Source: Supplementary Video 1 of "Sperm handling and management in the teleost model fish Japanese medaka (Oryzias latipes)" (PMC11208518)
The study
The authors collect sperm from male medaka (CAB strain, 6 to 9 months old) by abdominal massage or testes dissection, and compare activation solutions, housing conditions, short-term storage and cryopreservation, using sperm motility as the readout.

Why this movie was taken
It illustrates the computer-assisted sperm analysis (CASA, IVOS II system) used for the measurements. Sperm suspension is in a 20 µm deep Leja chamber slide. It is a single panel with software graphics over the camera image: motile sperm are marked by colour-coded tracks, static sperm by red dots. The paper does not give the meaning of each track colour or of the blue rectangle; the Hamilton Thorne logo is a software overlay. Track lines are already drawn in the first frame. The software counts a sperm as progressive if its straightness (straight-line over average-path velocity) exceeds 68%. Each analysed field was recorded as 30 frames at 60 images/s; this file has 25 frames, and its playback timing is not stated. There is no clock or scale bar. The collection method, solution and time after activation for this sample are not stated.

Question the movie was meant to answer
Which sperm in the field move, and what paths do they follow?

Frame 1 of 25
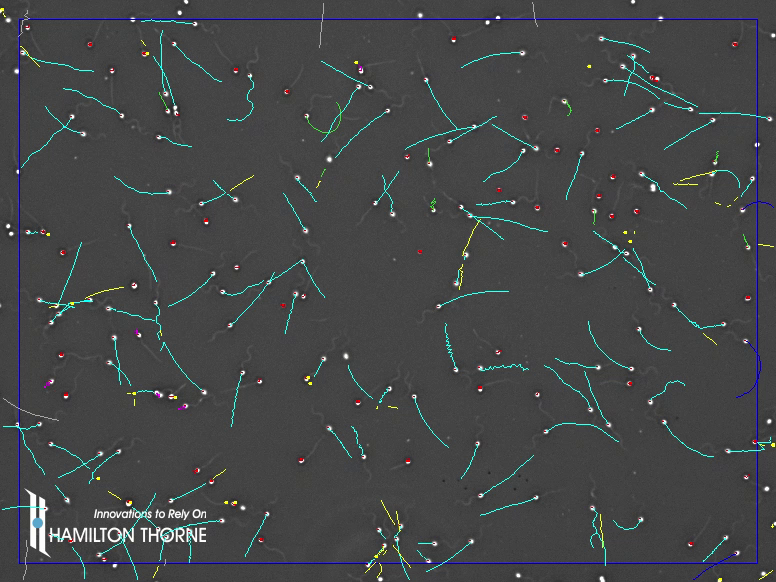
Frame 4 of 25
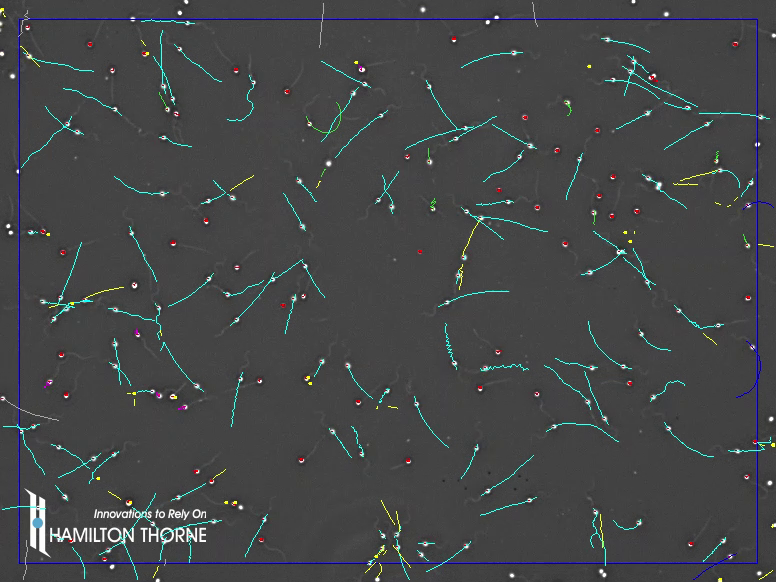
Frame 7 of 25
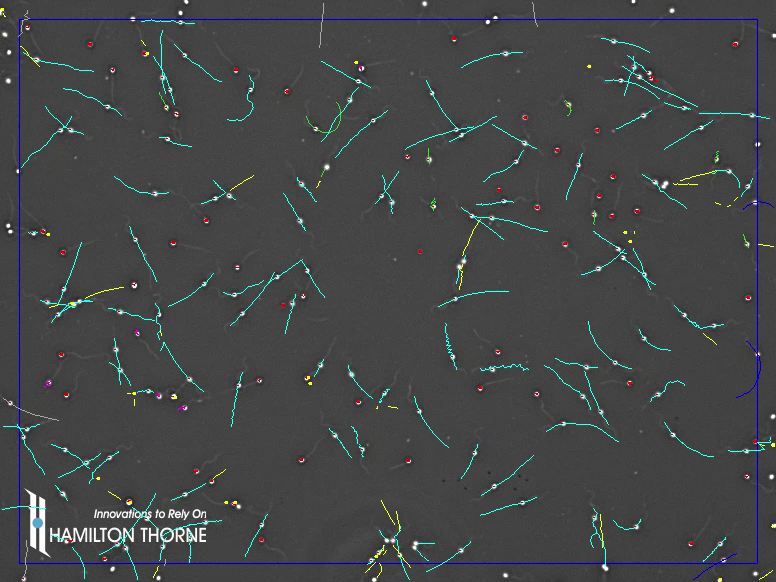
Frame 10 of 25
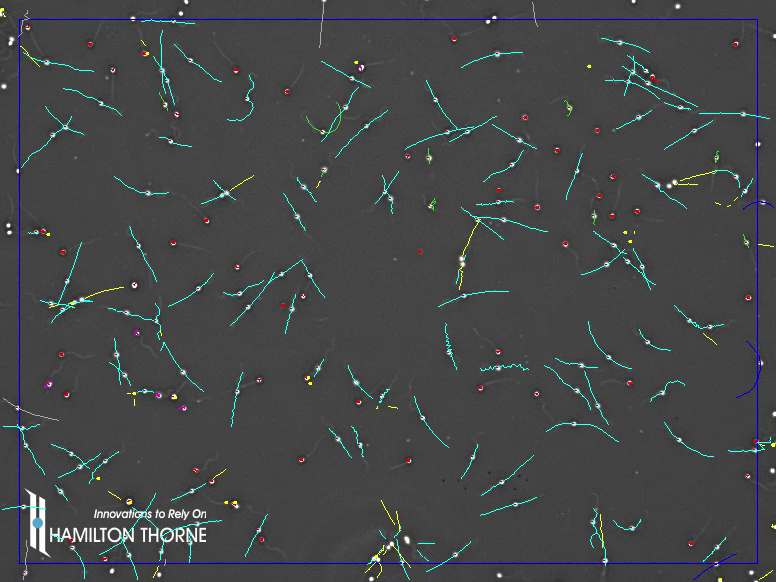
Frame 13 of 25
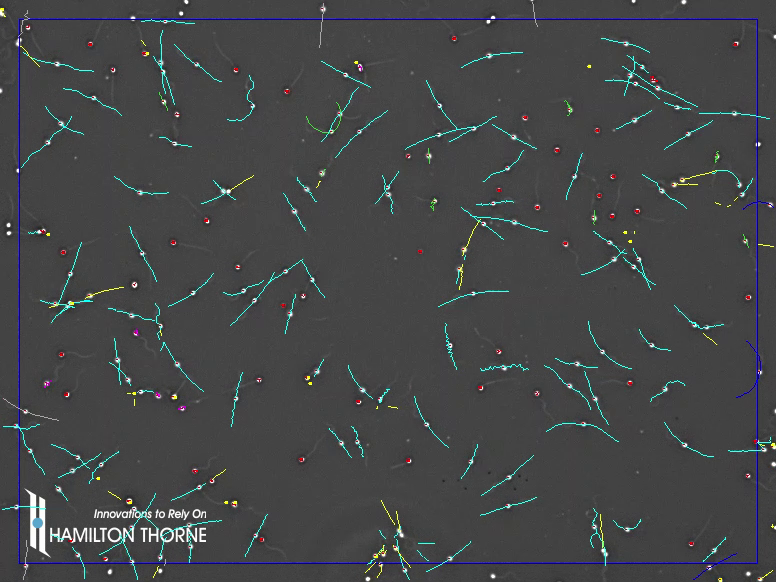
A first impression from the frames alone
Steady circlers look progressive because the recording is shorter than their circle. The border sperm sweeps about 110 to 120° clockwise at constant speed over the movie, slightly farther along its path than a straight swimmer, so it would close a circle in roughly 1.2 s if the curvature persisted. For a circular arc, straightness is sin(θ/2)/(θ/2), which falls below 0.68 only after about 165 to 170° of turning. In a 30-frame, 60 images/s recording, a cell circling with a period longer than about 1 s therefore passes as progressive. The many gently arced tracks here may be pieces of circles, so progressive in this assay may not mean able to travel far. The arcs are seen, the threshold is geometry, and persistence of curvature is inference.

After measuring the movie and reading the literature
Short sperm recordings can miss wide circles
In one short movie of fish sperm, one of 70 cleanly tracked sperm drawn in the presumed "progressive" colour swam a large part of a circle, but most swam nearly straight, gentle curves often did not last even within the clip, and the general limit of short recordings is already in print.

A sperm swimming in a wide circle looks like a bent line if watched only briefly. The first reader argued that this medaka assay, which watches each field for half a second, would therefore call some circlers progressive, and that many gentle arcs here might be pieces of circles.

The second part came out badly. If every sperm kept its own curvature, the most curved third should keep about 89% of it from the first half of the clip to the second; they keep 45% (n=83). Turning is not random either: the halves correlate (Spearman 0.52), outside a random-heading simulation. The population lies between the two. Independent noise does not explain the shortfall, though slower head wobble might explain part. The decisive test, a longer recording, does not exist.

The first part holds for few cells. The border sperm does follow a clean circle, 137°, with equal halves, somewhat more than the reader's 110-120°. An arc must turn 167.5° to reach straightness 0.68, as the reader calculated. But this sperm's track is blue. Blue tracks starting inside leave the rectangle by frame 10, and cyan or partly cyan ones that leave do so from frame 11, so it was probably set apart as an early leaver; its return for 16 frames inside in total sits awkwardly with a simple frame count. The better example is a cyan sperm at lower right that turns 140° with straightness 0.78. It is the only one of 70 clean cyan tracks to exceed 90°; five exceed 60° and 54 turn 30° or less. No cyan track of 95 falls below 0.68, which fits cyan meaning progressive, although the paper gives no key. A tighter circler, turning 225°, is green.

Holding each curvature fixed, none of 70 cyan sperm would fail the threshold in the stated half second, three in one second and twelve in two. Since curvature is not fixed, these probably overstate the bias.

The paper states the 30-frame recording and says the threshold excludes circling sperm. Its five figures and supplement show no curvature; mean straightness is 94-97%. The nearest paper opened, on bull sperm, already says that one-second recordings limit reconstruction of circular paths and uses longer ones. Fish sperm can circle and later straighten, and mouse sperm can switch circling sense.

Seen: a few steady arcs in one field. Untested: whether they close, why they turn, and whether it matters for fertilisation. This is a known measurement limit, with one good cyan example and little sign of a large effect here.

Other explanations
1. Transient turning (wandering or change of sense). For: curvature carry-over 45% against 89% if fixed; mouse sperm can switch circling sense by an abrupt roll (PMC4354980). Against: equal halves in the strongest arcs; same sense in 15 of 16 cyan tracks turning >30°. About 65% likely for most gentle arcs; about 15% for the 140° arc within the clip.
2. Border sperm not scored progressive because it left early. For: exit-frame split, 3 blue v 5 cyan or mixed. Against: no colour key; it is inside for 16 frames in total. About 75%.
3. Tracking or collision artefact. For: several low-STR or strongly turning tracks have large heading residuals, e.g. (466,254), 40°; the cyan path at (712,174) is cut near a collision. Against: the clean arcs checked fit circles to 0.15-0.55 px. Unlikely (5%) for the border and 140° arcs.
4. Bulk flow bending tracks. Against: both senses occur in clean tracks turning >30°, 14 clockwise and 6 anticlockwise, among straight and static cells. Unlikely (5%).
5. Dropped or duplicated frames. Against: even median steps, 2.1-2.5 px. Rejected.

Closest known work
PMC11019440 (opened), nearest: bovine sperm. Says conventional systems generally allow 1 s recordings, "limiting the possibility to reconstruct longer trajectories (i.e., circular paths)", and uses longer acquisition with a fitted curvature radius. Same limitation and remedy; differs in species, deep chamber and absence (in passages read) of an STR threshold calculation.
PMC13440221 (opened): fish sperm; circular and semicircular CASA tracks early after activation, becoming more linear with higher STR. Same track type; window length not treated in the passages read.
PMC4354980 (opened): mouse sperm; circles over 3-4.4 s, and abrupt changes of sense.
PMC9546881 (opened): circular swimming as a standard CASA simulation mode.
Left as new: only the 167.5° figure for this 68% threshold, which is simple geometry, and one medaka field's counts. No medaka paper on this was found (searches 6, 30).

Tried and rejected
Fixed curvature for the whole population: rejected by simulation. My first reading that noise explained much of the 45% carry-over: withdrawn, since independent noise lowers it only to 89%. Pure random heading: also rejected. Dropped frames: rejected. Blue = any exit: rejected, as some exiting tracks are cyan. Green = low STR only: rejected; the six mainly green tracks have STR >0.68 and are slow, 0.43-0.75 px/frame, though some cyan tracks are as slow. Clockwise excess (14 v 6 in clean tracks): unplanned, small, not pursued. No micrometre scale was assumed.

